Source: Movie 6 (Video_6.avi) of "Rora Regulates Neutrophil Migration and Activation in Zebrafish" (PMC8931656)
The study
The authors ask which genes act inside neutrophils to control their movement, using zebrafish larvae and human cells. One candidate is roraa, which encodes the transcription factor Rorα.

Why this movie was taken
It is a genetic test of roraa in neutrophils. Cas9 is made only in neutrophils (lyzC promoter), while two guide RNAs against roraa exon 2 are expressed throughout the body. Left panel: control (its exact genotype is not stated). Right panel: roraa-targeted line. The head region of live larvae 3 days after fertilisation is shown. Green is GFP driven by lyzC, marking neutrophils; grey is bright field. Coloured lines are tracks of individual cells. The printed clock runs from 00:00 to 00:29, probably hours:minutes at 1 min per frame, as in the sister movies. Scale bar probably 100 µm (taken from the matching figure).

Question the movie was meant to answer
How do neutrophils in the head move in control and roraa-targeted larvae, and does their movement differ?

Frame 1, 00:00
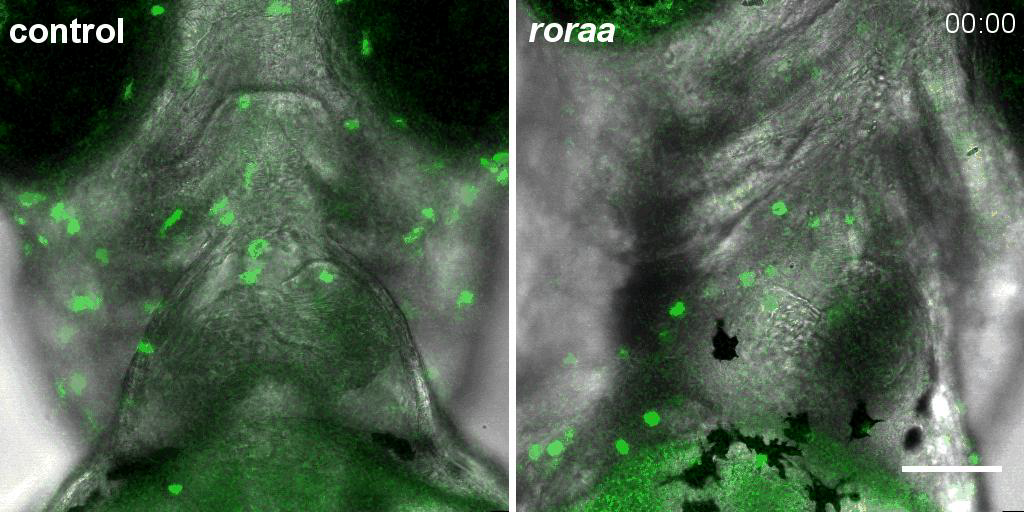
The neutrophils here are patrolling the head tissue of unwounded 3-day-old larvae, apparently seen from below, with the eyes toward the front and the yolk behind the heart region. A neutrophil normally crawls through such interstitial tissue in an amoeboid way: actin polymerisation pushes out a leading edge while actomyosin contraction pulls in the rear, so a polarised, elongated shape usually goes with active crawling. Rorα is a nuclear receptor that controls transcription, so losing it should alter the cell's motility programme before filming starts rather than during these minutes. Because Cas9 is confined to neutrophils, any defect should originate in those cells, although editing is probably mosaic and GFP shows only lyzC promoter activity, not which cells are edited.

Control neutrophils are scattered through the tissue beside the jaw and under the eyes, and several are stretched or irregular, including one rod-shaped cell that looks polarised. The roraa-targeted larva shows fewer obvious neutrophils, and its brightest ones are mostly compact and round, which could mean weak polarisation. That larva lies at a different angle, so cell number and distribution cannot be compared fairly. No tracks have built up yet, so shape only hints at movement; the coming displacements must test it.

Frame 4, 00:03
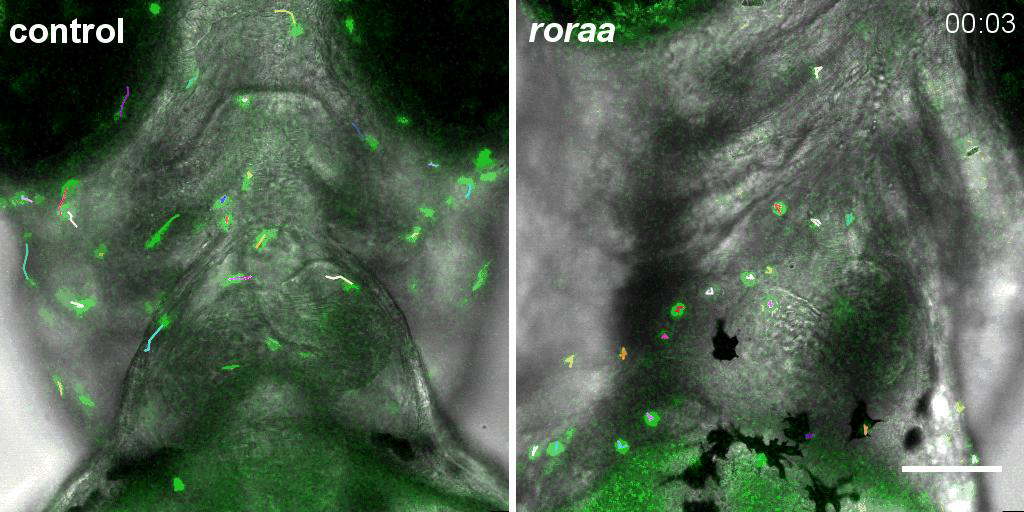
Control neutrophils are crawling actively, whereas the roraa-targeted cells stay in place. Along the edge of the heart region, one control cell advances about 30 µm in three minutes, roughly 10 µm/min if the bar is 100 µm, and another at the side of the head covers a similar distance toward the rear. A third heads toward the eye, so these directions fit individual patrolling better than a shared chemical gradient. The rod-shaped cell shifts its bulk about 17 µm rearward and outward, into the thin process it had held on that side, so that process was probably its leading edge; the fine line left behind is its track. Three GFP-bright bodies, one drawn into a streak, appear over the heart region where none lay a minute earlier, too suddenly for crawling; blood flow probably carried them.

The roraa-targeted neutrophils remain round and leave only tiny zigzags. The brightest cells' outlines move only about 1 µm and the surrounding yolk and eye signal stays fixed, so the zigzags are probably uncertainty in locating each cell's centre rather than crawling or specimen wobble. This supports the weak-polarisation reading, probably from failure to sustain a front and rear, though tighter adhesion or poor cell health could also stall them.

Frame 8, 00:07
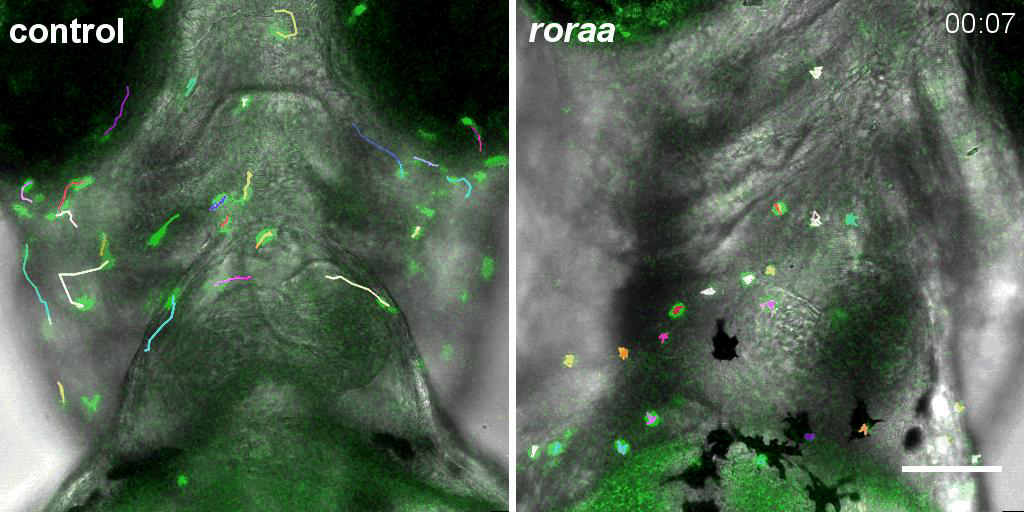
Control neutrophils keep exploring by mixing runs, pauses and turns, while roraa-targeted cells still gain almost no ground. At the side of the control head, one cell travels about 50 µm rearward in four minutes, whereas the cell hugging the heart edge slows after an initial run. Beside the jaw, one of two apparently overlapping neutrophils departs, then swings sharply toward the midline while the other stays; the track's first leg may therefore join two cells. Another, between the eyes, doubles back. Such turns probably mean that a new actin-rich front replaces the old one without a dominant guidance cue. The rod-shaped cell pauses at the rear end of its short path, its body shifting by only about 6 µm; the fine line ahead of it is track, not a process.

The roraa-targeted cells' tracks fold into tight knots while the brightest cells' outlines still stay within about 1 µm. The knots therefore mostly record jitter in the tracking, which strengthens the case for failed translocation but does not separate weak protrusion from excess adhesion or poor health.

The three bodies over the control heart were gone within a minute, as expected for cells carried in blood.

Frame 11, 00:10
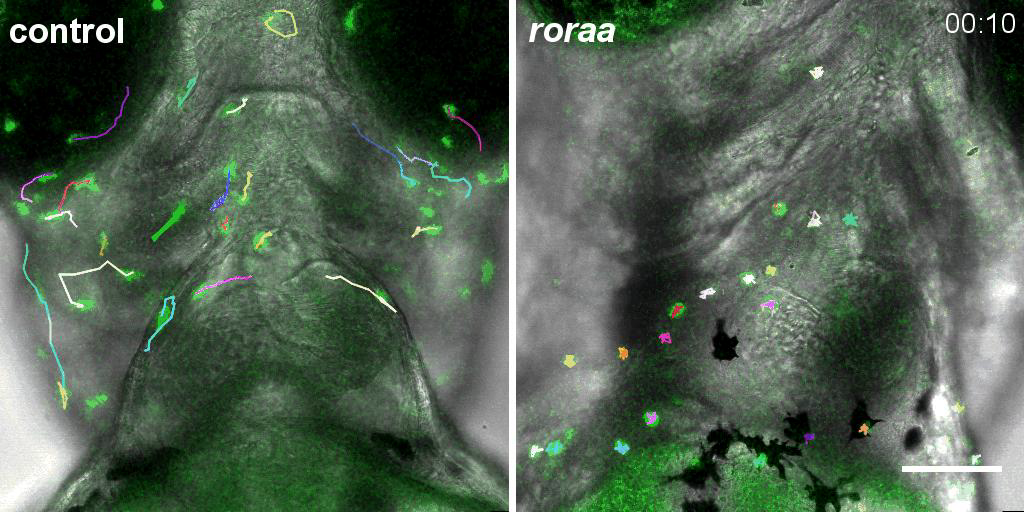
Control neutrophils are now repolarising, so their pauses look like phases of a crawling cycle rather than loss of motility. The rod-shaped cell shows this best: after pausing at the rear end of its path, its GFP-filled body moves about 20 µm back to where it began, so front and rear have changed places; the narrow line behind it is its track. The cell on the heart edge likewise makes a U-turn and stretches back along its old path. Probably Rac-driven actin assembly builds a new front while RhoA–myosin contraction takes over the former one.

Other control cells switch into runs: one beside the midline goes from jitter to about 30 µm of forward travel, and the cell at the side of the head covers about 40 µm rearward in two minutes, faster than before, and by 00:10 reaches another neutrophil.

The roraa-targeted neutrophils show neither runs nor turns; their tracks only thicken into knots. The visible cells stay round, GFP-positive and unfragmented, which argues against overt lysis but not subtler ill health.

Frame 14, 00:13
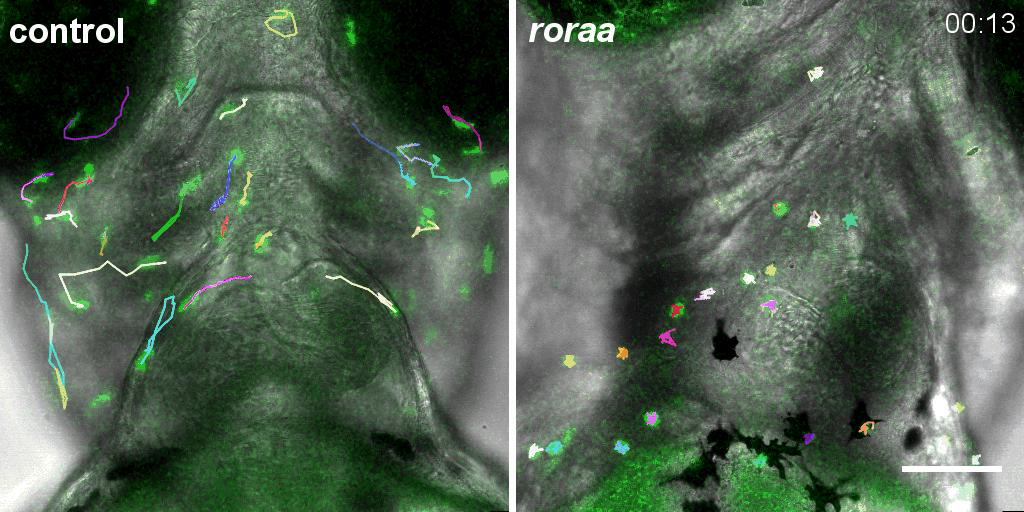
Control neutrophils keep reversing and then running, so they can replace a front without losing motility. The cell on the heart edge completes its U-turn and crawls about 45 µm rearward along the margin, slightly past its starting point. At the side of the head, the track of the rearward runner doubles back about 70 µm toward the eye, although it had just overlapped another neutrophil, so the two may have been swapped. Cells near both eyes also turn back, while another advances toward the midline and pauses. With turns so varied, each cell probably reorients by its own cycle of front formation and collapse.

The formerly rod-shaped cell follows its reversal with a run: its body becomes irregular as the new front advances about 30 µm, leaving a straight, motionless track where it had been.

Most roraa-targeted neutrophils still stay round and stationary. A few tracks widen by about 10 µm, including a small hook beside a pigment cell; no GFP-bright body is visible at the hook's new tips and brighter neighbours do not shift, so tracking error on a very faint cell is likelier than residual motility.

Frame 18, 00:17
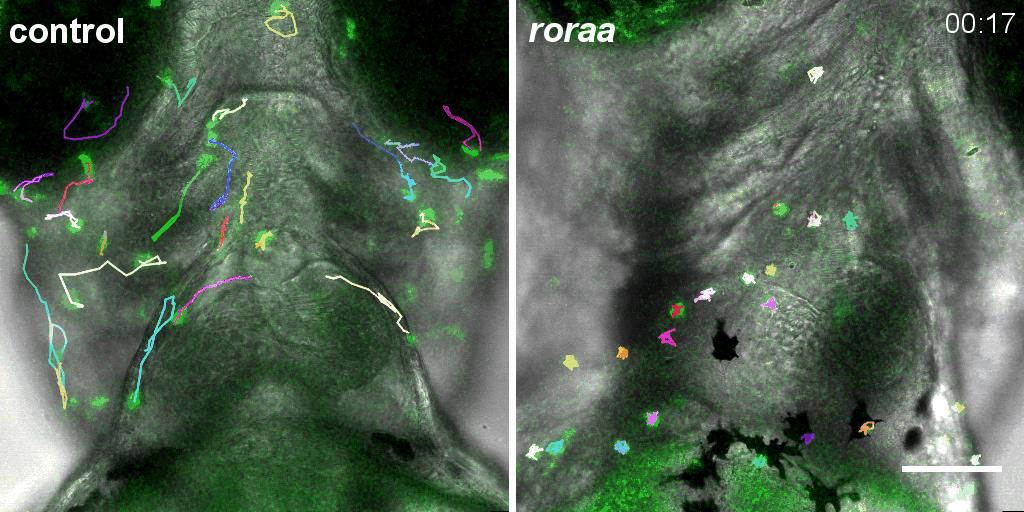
Control neutrophils keep alternating persistent runs with reversals, and some are now drawing close together. The cell on the heart edge holds its new direction and crawls about 35 µm further rearward, so its front has stayed stable since the U-turn. The side-of-head cell instead loops inward, toward the heart, and then turns rearward again, and the one between it and the midline retraces part of its path.

Near the jaw, two neutrophils turn toward one another and nearly meet, while the formerly rod-shaped cell advances about 30 µm toward them. A local signal or shared tissue path could guide them, but chance encounter is equally plausible. That cell now has a broad, irregular front while it travels, so active crawling here does not require a rod-like outline; the long straight line behind it is its track.

The roraa-targeted neutrophils remain round and their knots hardly grow. The small hook does not develop into a run and still contains no visible cell body, so residual motility is not shown, favouring a failure of sustained translocation over merely slower crawling.

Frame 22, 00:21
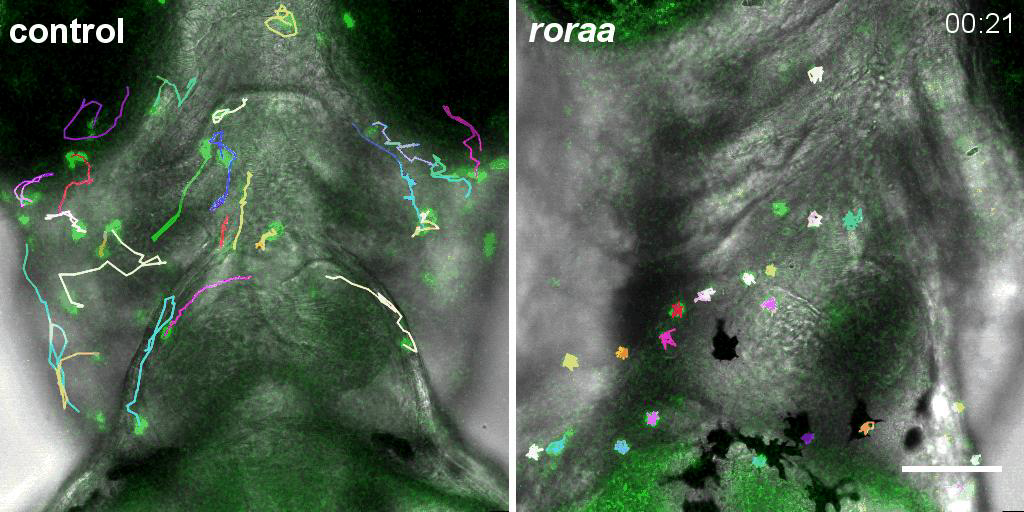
Control neutrophils are still steering individually, and encounters with neighbours are not building into a swarm. Behind the jaw, one cell leaves its back-and-forth path, lengthens, then runs about 40 µm outward and forward, fastest around 00:19-00:20, and rounds up beside a nearly stationary neutrophil. The former rod-shaped cell and another now lie side by side, but cells elsewhere keep their own courses. Neutrophil swarms elsewhere draw cells in from around, so chance meetings or very local cues fit better.

Near the eye, a neutrophil bends into a horseshoe: its front curls round while the rear still follows the old path. The existing front is probably being steered there, rather than replaced as in a reversal. The heart-edge cell sidesteps, then resumes crawling rearward, while a neighbour creeps along the same margin, which may act as a guiding surface.

The roraa-targeted cells remain in place; one knot widens by roughly 10 µm without becoming a run.

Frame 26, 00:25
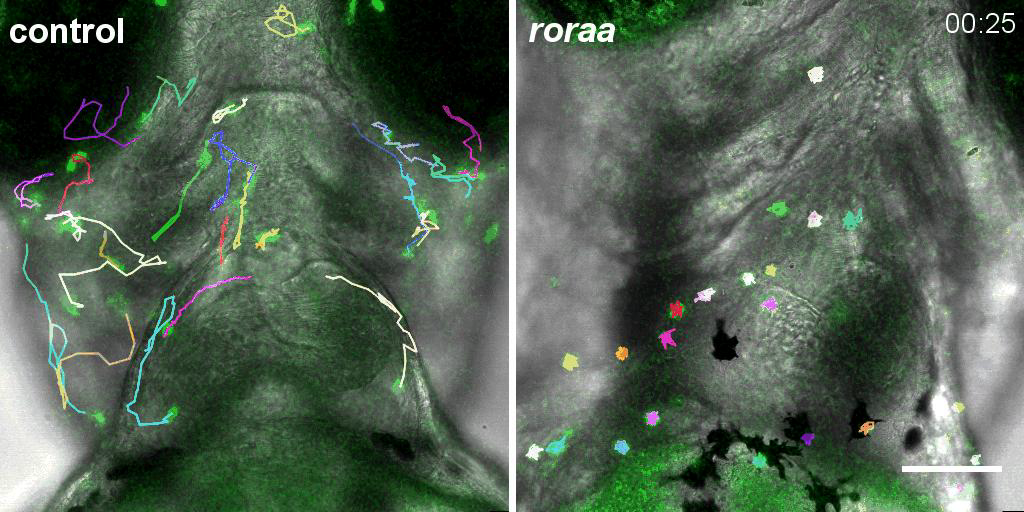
Control neutrophils are now being deflected by tissue structures and leaving neighbours soon after contact, which argues further against swarming. At the side of the head, one cell crosses inward to the heart margin, then turns forward beside it, covering about 80 µm in four minutes. The margin probably acts as a barrier or guide, but not an obligatory track: the heart-edge cell turns inward, covers almost 30 µm in two minutes, then slows.

Near the jaw, one of the paired neutrophils leaves toward the midline while the formerly rod-shaped cell stays. The cell that had rounded up behind the jaw lengthens again, crawls outward and overlaps another neutrophil, so its rounding was only a pause. The horseshoe-shaped cell stays bent: its new arm lengthens and thickens while the arch holds its place, so the front has been steered but the rear has not followed it.

The roraa-targeted neutrophils show no comparable run or turn. One seems to gain a point, but the point keeps exactly the same outline from minute to minute and is probably its track. The persistent arrest fits lost translocation, but still cannot separate weak protrusion from excess adhesion or poor health.

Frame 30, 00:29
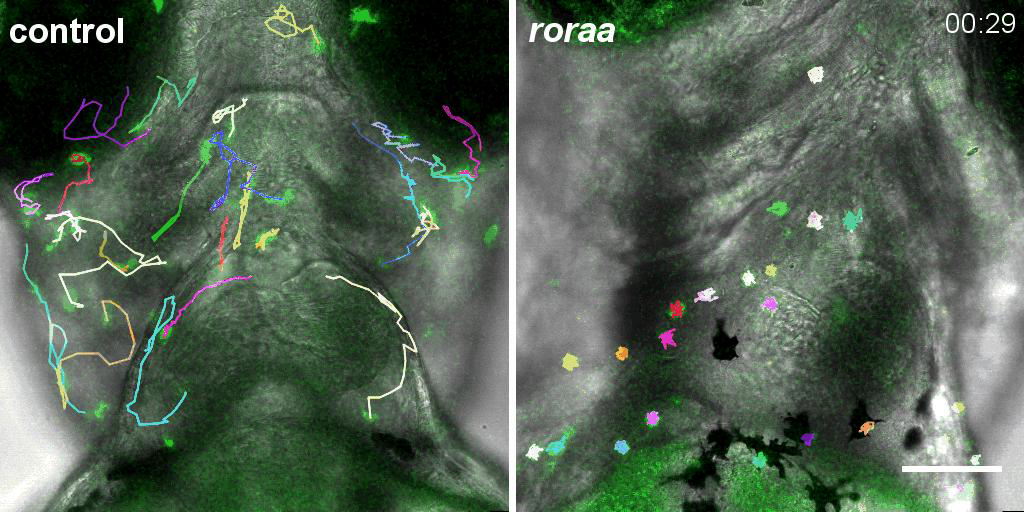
Control neutrophils keep their motility to the end. The cell that left the jaw pair creeps rearward, then runs about 40 µm across the midline in roughly two minutes, while its former partner stays put. Nearby, a cell that had been hovering runs about 30 µm rearward, so a pause here is reversible. The horseshoe-shaped cell gives up its turn: the extended arm draws back and the body gathers at the bend, so a protruding front need not commit the cell to a new path.

The side-of-head cell hooks outward and back, and the cell on the opposite heart margin leaves that surface, crosses inward and turns rearward. The margin is therefore a guide at most. The heart-edge cell fades after a short inward track, while an untracked GFP spot appears behind it; that last leg may be mislinked.

The roraa-targeted neutrophils stay confined to knots about 20 µm wide or less after 29 minutes, with no run. Neutrophil-restricted Cas9 makes a cell-autonomous requirement for Rorα plausible, probably through transcripts needed to sustain polarity or traction. One larva per condition and an unstated control leave the mechanism and specificity open.

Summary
Neutrophils patrol unwounded head tissue by amoeboid crawling, normally powered by actin assembly at the front and myosin contraction at the rear. Control cells combined runs with pauses and changes of direction. From 00:00 to 00:07 several ran at roughly 10 µm/min, assuming a 100 µm bar. A rod-shaped cell moved its body about 20 µm one way by 00:05, paused, returned by 00:10 and then ran forward. The heart-edge cell reversed between about 00:07 and 00:13, then held its new course past 00:17. A cell near the eye bent into a horseshoe by 00:21, was still bent at 00:25, then withdrew its new arm by 00:29, so a steered front did not always carry the cell with it. Cells met near the jaw at 00:17-00:21 and one later left, so no swarm formed. By 00:29 the control tracks ran in varied directions, as expected for individual exploration. The roraa-targeted neutrophils started mostly round and stayed in small knots throughout; the slight widening of some tracks around 00:13-00:21 came without visible cell travel. Rorα is a transcription factor, so its loss probably changed the motility programme before filming. Neither actin, myosin nor Rorα was imaged.

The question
Control neutrophils wander actively and change direction often, whereas roraa-targeted neutrophils barely translocate. The contrast is visible by 00:03, clear at 00:07 and 00:13, and strongest at 00:29, when several control paths exceed 100 µm and the targeted cells' knots span about 20 µm or less. For these two larvae the movie answers clearly that movement differs. It only partly supports Rorα as the cause: neutrophil-restricted Cas9 points to a cell-autonomous role, but there is one larva per condition, the control genotype is unstated, editing is not shown, and the larvae lie at different angles. It cannot separate lost protrusion, excess adhesion and poor health.

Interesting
1. Nearly all tracked roraa-targeted neutrophils stall, although editing was expected to be mosaic. An earlier lyzC-Cas9 line showed about 40% mutation at its target, yet neutrophil targeting of rac2 stopped most cells (PMC5897731). Editing may be efficient here, or the whole larva may be unwell. A diffuse signal over the targeted larva's heart region changes shape from minute to minute, probably because the heart still beats, so a dead larva is unlikely. I am sure of the arrest, not its cause. Neutrophil genotyping, macrophage motility and rescue with guide-resistant roraa would distinguish these.

2. The arrest is tighter than the tracks suggest. Over the first 11 minutes the brightest targeted cells' outlines shift by only about 1 µm, so much of each knot is probably tracking jitter, and late points on some cells are track rather than protrusion. In sister movies of the same study, neutrophils with dominant-negative Rorα still make some runs, while those given SR3335 mostly form knots. Full loss may stop cells more completely than partial interference, or this larva may be an extreme case. Confidence is moderate, since fainter cells could not be judged; track-free imaging of F-actin and myosin reporters in more larvae could test this.

3. Control neutrophils follow the heart margin for long stretches, yet some leave it (00:25-00:29). The margin may be a contact guide rather than a fixed route. Confidence is moderate, since few cells do this and one late track may be mislinked. Three-dimensional imaging with labelled matrix or epithelium, comparing persistence on and off the margin, would test it.

